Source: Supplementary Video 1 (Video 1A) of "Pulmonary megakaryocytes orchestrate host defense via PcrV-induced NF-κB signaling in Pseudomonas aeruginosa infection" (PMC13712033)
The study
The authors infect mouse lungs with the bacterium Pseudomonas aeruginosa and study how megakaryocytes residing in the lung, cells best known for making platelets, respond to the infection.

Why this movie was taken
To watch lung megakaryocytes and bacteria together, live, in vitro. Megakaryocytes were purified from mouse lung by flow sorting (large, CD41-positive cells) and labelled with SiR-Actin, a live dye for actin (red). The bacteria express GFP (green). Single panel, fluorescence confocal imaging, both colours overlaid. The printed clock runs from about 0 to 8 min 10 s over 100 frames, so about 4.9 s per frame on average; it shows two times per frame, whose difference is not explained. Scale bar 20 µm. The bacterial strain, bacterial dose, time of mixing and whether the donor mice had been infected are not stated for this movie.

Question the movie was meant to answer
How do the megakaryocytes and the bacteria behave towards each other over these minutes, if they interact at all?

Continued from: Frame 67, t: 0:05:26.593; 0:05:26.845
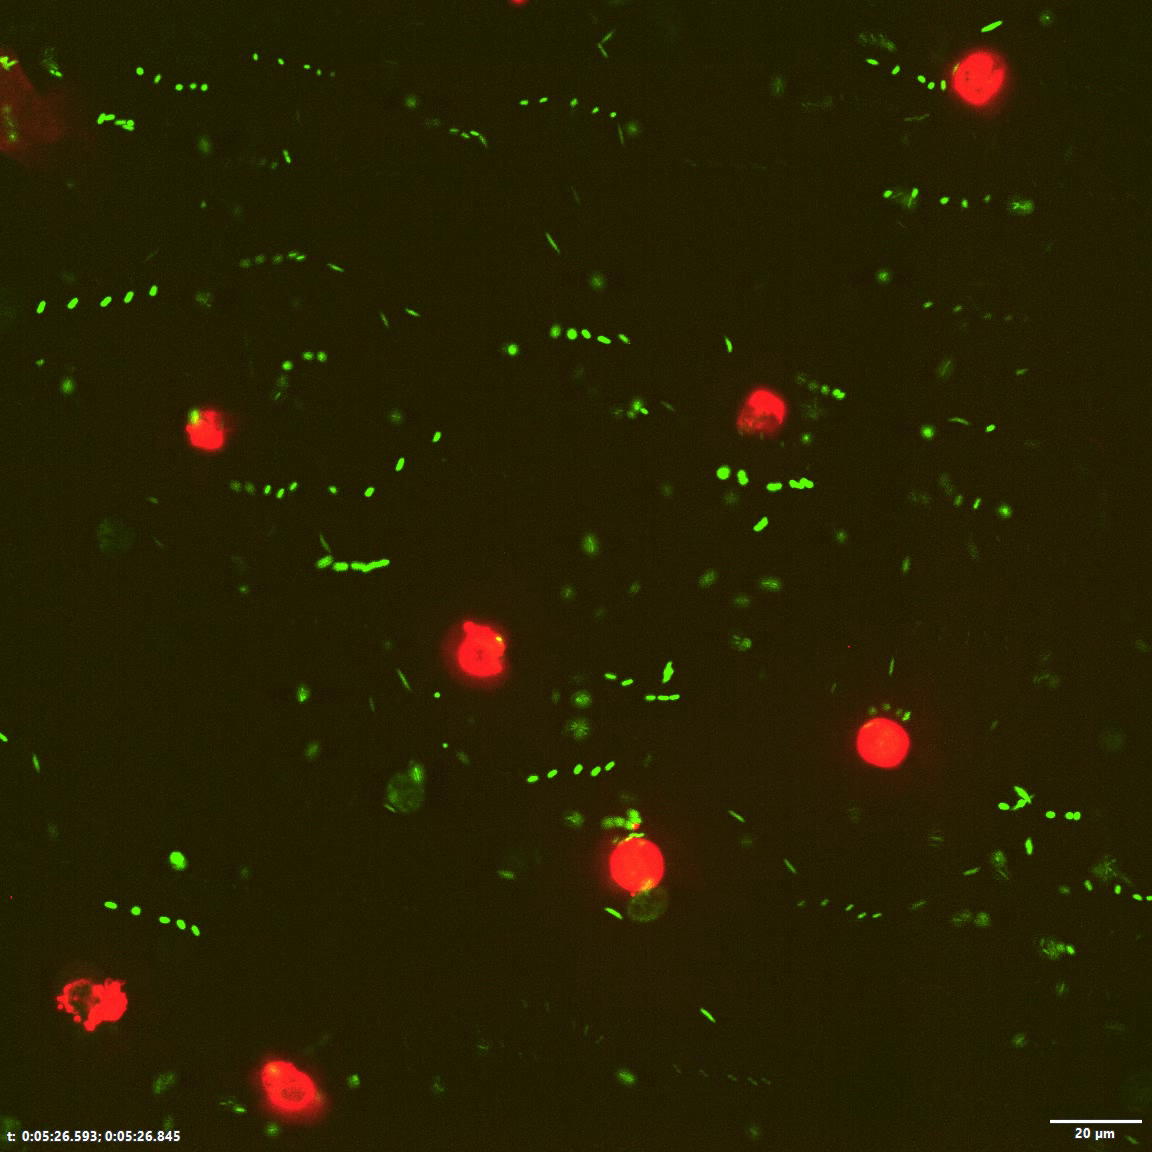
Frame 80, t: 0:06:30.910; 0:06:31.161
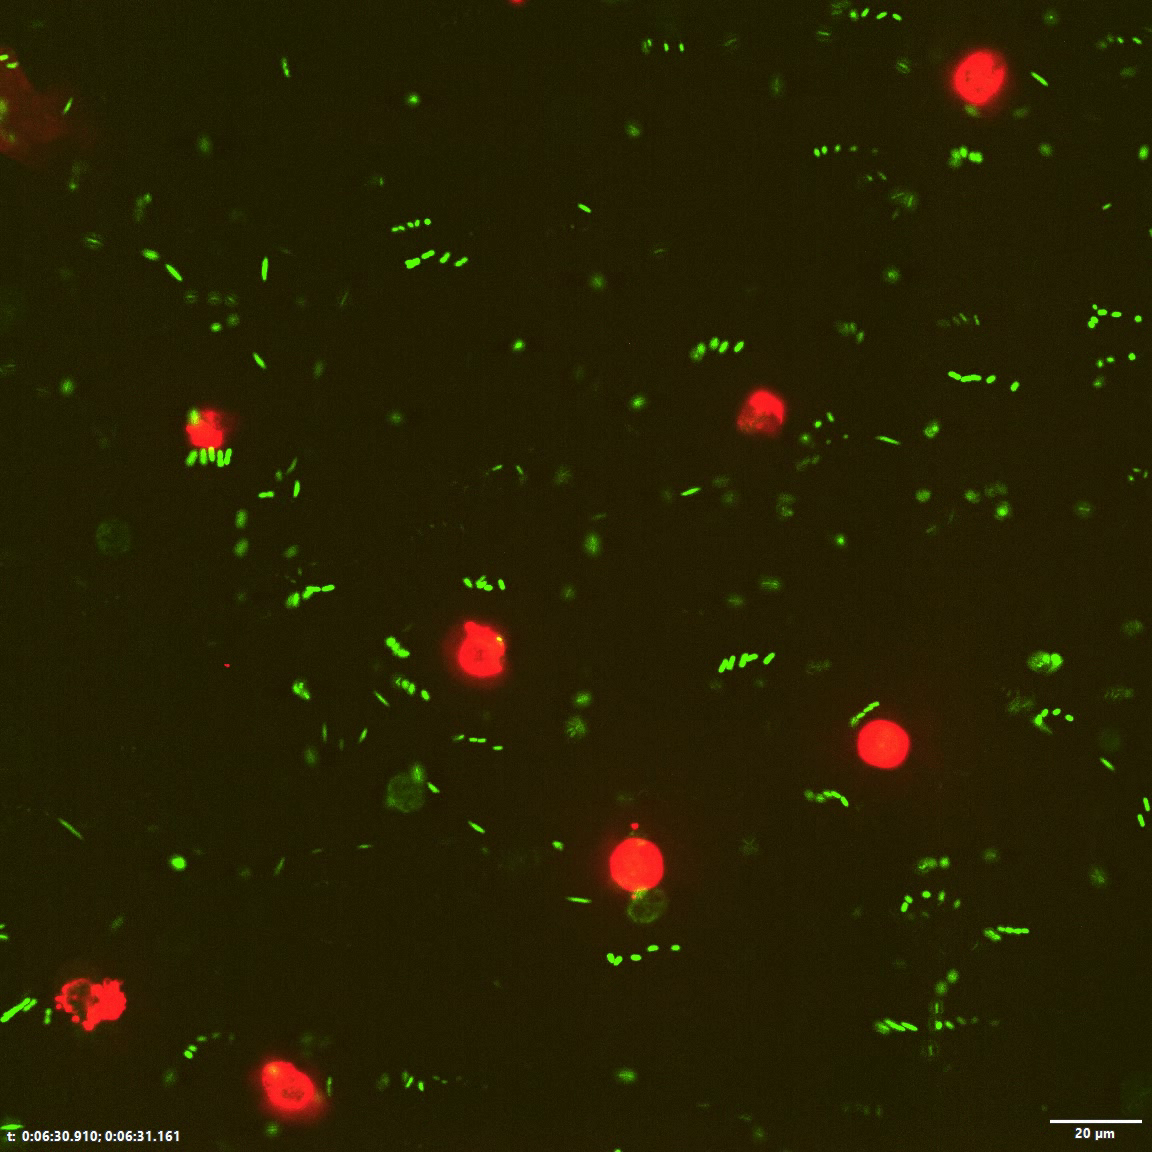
The megakaryocytes again let go of almost every bacterium that reaches them, even as the drift slows and briefly reverses. The cluster at the top of the rimmed cell below centre appears along its right side at 336 s and is gone by 346 s, so those rods were swept round rather than stuck. The small actin-positive fragment stayed behind, so it is probably anchored to the cell. That cell's earlier GFP also stays, now at the edge facing the round body.

On the central cell rods arrive on the other side, as the drift runs leftward from about 351 to 381 s. They lie at its upper right at 361 s, on top at 366 s and at its upper left by 371 s, overlap the top at 376-381 s and have left by 391 s. This slow passage of about 25 s fits weakly held rods carried round the surface, or successive visitors. GFP over the cell right of centre at 346 s is gone by 356 s.

At 391 s a row of rods only 2-3 µm apart lies against the left cell's lower edge, probably one slow rod caught repeatedly as it skims past. That cell's upper-edge bacterium has now held for about 375 s and the notch spot persists, while SiR-Actin shows no clear cup or spreading. These two residents therefore look like stable adhesion or earlier uptake, not ongoing engulfment.

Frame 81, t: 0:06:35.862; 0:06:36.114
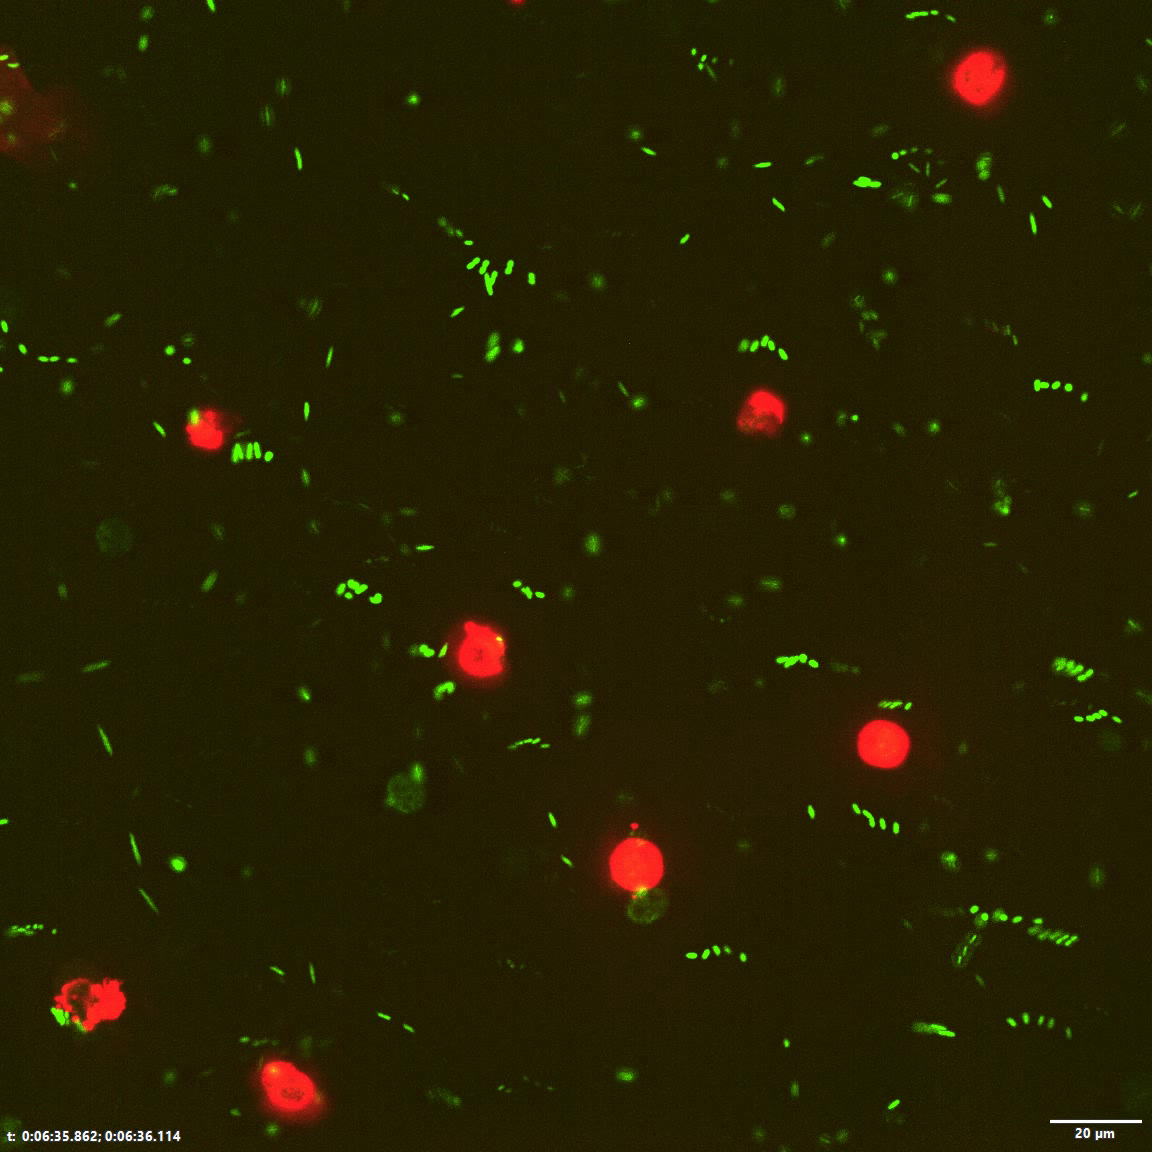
The drift is now carrying bacteria off some megakaryocytes and onto the upstream sides of others. The row under the left cell has moved about 9 µm to the right and clear of it in 5 s, its first rod now about where its last one was. This supports a single slow rod skimming past rather than sticking. Another row rises over the top of the rightmost lower cell, as expected if liquid carries rods around a fixed, round obstacle.

Rods arriving from the left now touch the ragged cell's lower-left border and sit close together, so they may have slowed or stopped there. Its irregular surface could snag bacteria, and earlier GFP on this border lasted tens of seconds, but one frame cannot show attachment. Bunched rods also reach the central cell's left side without clearly touching it; slower flow just upstream of a cell would explain this too.

The left cell's bacterium (about 380 s) and the notch spot hold, with no clear SiR-Actin cup.

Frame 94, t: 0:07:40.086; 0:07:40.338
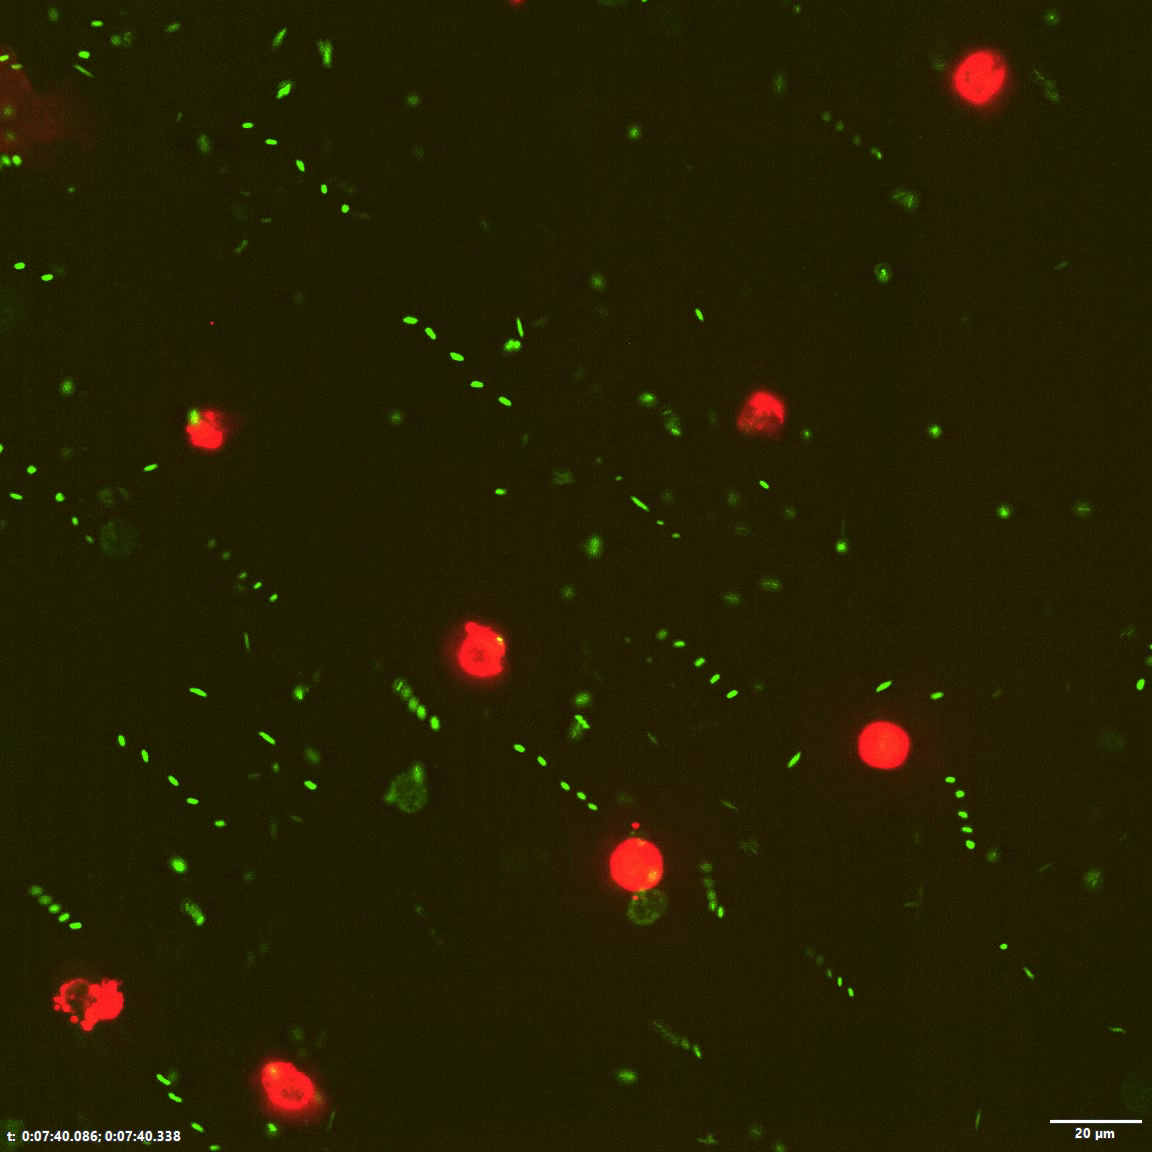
A faster, redirected flow has cleared most visitors from the megakaryocytes, but the rimmed cell below centre keeps its bacterium. GFP held at that cell's lower edge, where the actin-poor round body touches it, stretches inward at 406 s and by 411 s lies about 3 µm further in, over the lower-right interior, where it has stayed for about 50 s. This is probably the same object first seen over this cell at 247 s, so the contact has lasted over 200 s. It moved just as the outside flow surged, which could have pushed a tethered rod; pilus-driven crawling is another possibility, known for *Pseudomonas* inside epithelial cells (PMC6703432). It may lie above, below or inside the cell, and SiR-Actin shows no clear cup.

The drift turned from sideways to steeply oblique by about 411-415 s, and strings stepped 7-9 µm before easing to about 6 µm, roughly twice the previous spacing. The ragged cell's rods are gone, so that border did not hold them. Rods at the top and lower left of the central cell left within about 10 s, and one beside the left cell at 425 s was also brief.

The left cell's bacterium (about 445 s) and the notch spot withstand this flow too, fitting firm adhesion or earlier uptake.

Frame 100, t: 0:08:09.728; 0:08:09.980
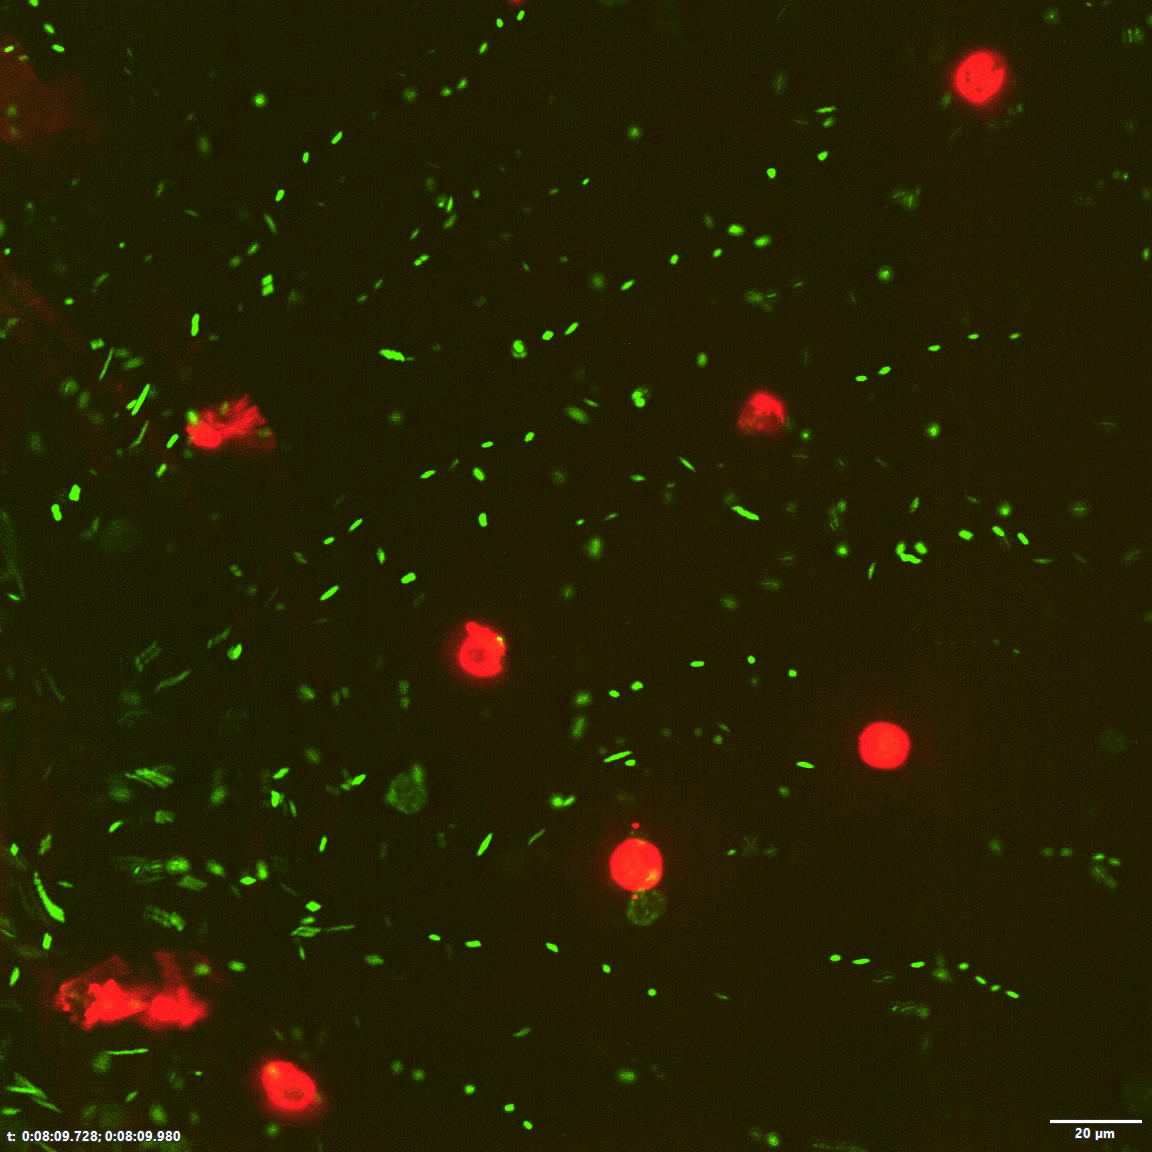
A sudden surge from the left appears to be dislodging the left and ragged megakaryocytes, which had barely shifted until 485 s. Within 5 s their SiR-Actin extends to the right, about 11 µm as streaks from the left cell and about 16 µm as a second bright body beside the ragged one. Each still shows signal at its old site, so the image probably combines positions before and during displacement; tearing or lysis is also possible. This is too abrupt and too one-sided for chemotaxis or protrusion. Bacteria crowd in from the same side and their strings fan outward, fitting liquid flow, while the other megakaryocytes and dish-bound rods hold, which argues against stage movement.

The left cell's resident GFP was in place until 485 s and still shows at its old site, with fainter spots within the streaks, perhaps the same rod carried along with the cell. The central notch spot persists, and the rimmed cell's GFP, over its interior since 411 s and on the cell since about 247 s, remains a lasting contact. Other visitors left within seconds. No clear actin cup appeared on the undisturbed cells, so the movie supports selective retention, not proven uptake.

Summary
Lung megakaryocytes, compact and rounded with strong SiR-Actin signal, sit almost still while *Pseudomonas* are brought to them largely by a shared drift of the medium, with some swimming. The drift is clear from about 15 s at 1-2 µm/s, changes direction several times, reverses, and surges near 183 s and after 411 s. Most bacteria touch a cell for seconds, sometimes slide round its surface, and leave. A few stay. The left cell gains a rod at its upper edge by 15 s. This rod swings and settles about 1.5 µm inward by about 105 s, its overlap with actin rising from a quarter to over 70%, and then stays until the last frame. The central cell's notch spot shifts shape until 45 s and is then fixed throughout; spots on the bottom cell are also long-lived but fade. The ragged cell holds GFP from 109 to about 247 s, then loses it. The rimmed cell gains GFP at 247 s and keeps it to the end, moving slowly between its edge and interior. No clear phagocytic cup, spreading or pursuit appears. At 490 s, an abrupt event during inflow from the left extends the actin signal of the left and ragged cells by 11-16 µm.

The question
The movie answers this partly. The two do interact: bacteria repeatedly touch megakaryocytes, and a small minority remain for minutes, outlasting many visitors and flows of 5 µm/s or more. The bacteria do the travelling; the cells neither chase nor visibly reach for them, and no sustained gathering supports chemotaxis. The left cell's rod, sinking inward over its first 90 s, is the best candidate for engulfment, but pivoting about an attached end fits too and its outer tip never clearly disappears. Uptake is not shown, because GFP over actin may lie above, below or inside a cell. Nor does the lack of a visible cup rule it out: the actin signal is saturated over the cell bodies, and in macrophages particles can also sink in without a cup (PMC7948798). Active capture is unproven, since actin-poor bodies hold bacteria too and the number stuck to the dish about doubles. The 490 s frame cannot separate displacement from rupture or release of cell material.

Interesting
First, the left and ragged cells' actin signal changes suddenly at 490 s. Flow-driven detachment seems likeliest, but lysis or expelled material is possible; confidence in any cause is low, as only the last frame shows it. Longer, faster filming under controlled flow, with membrane, DNA and viability dyes and a no-bacteria control, would separate these.

Second, the dim actin crescent of the rimmed cell fades steadily, mostly after about 190 s, as do the central cell's rim and the left cell's right flank. They might be retracting or shedding peripheral cytoplasm, but dish-bound bacteria also blur, so a focus shift or bleaching is equally plausible. Confidence is low; z-stacks with a CD41 or membrane label would test it.

Third, retention is site-specific: one bacterium stays while neighbours leave the same cell, and the rimmed cell's bacterium moves slowly within the cell outline for four minutes. This could reflect sticky membrane sites, bacterial pili or entry; *Pseudomonas* is known to crawl by pili inside epithelial cells (PMC6703432). I am fairly sure of the persistence, less of the cause. Pilus and flagellum mutants, inside/outside bacterial staining and actin inhibition would help.

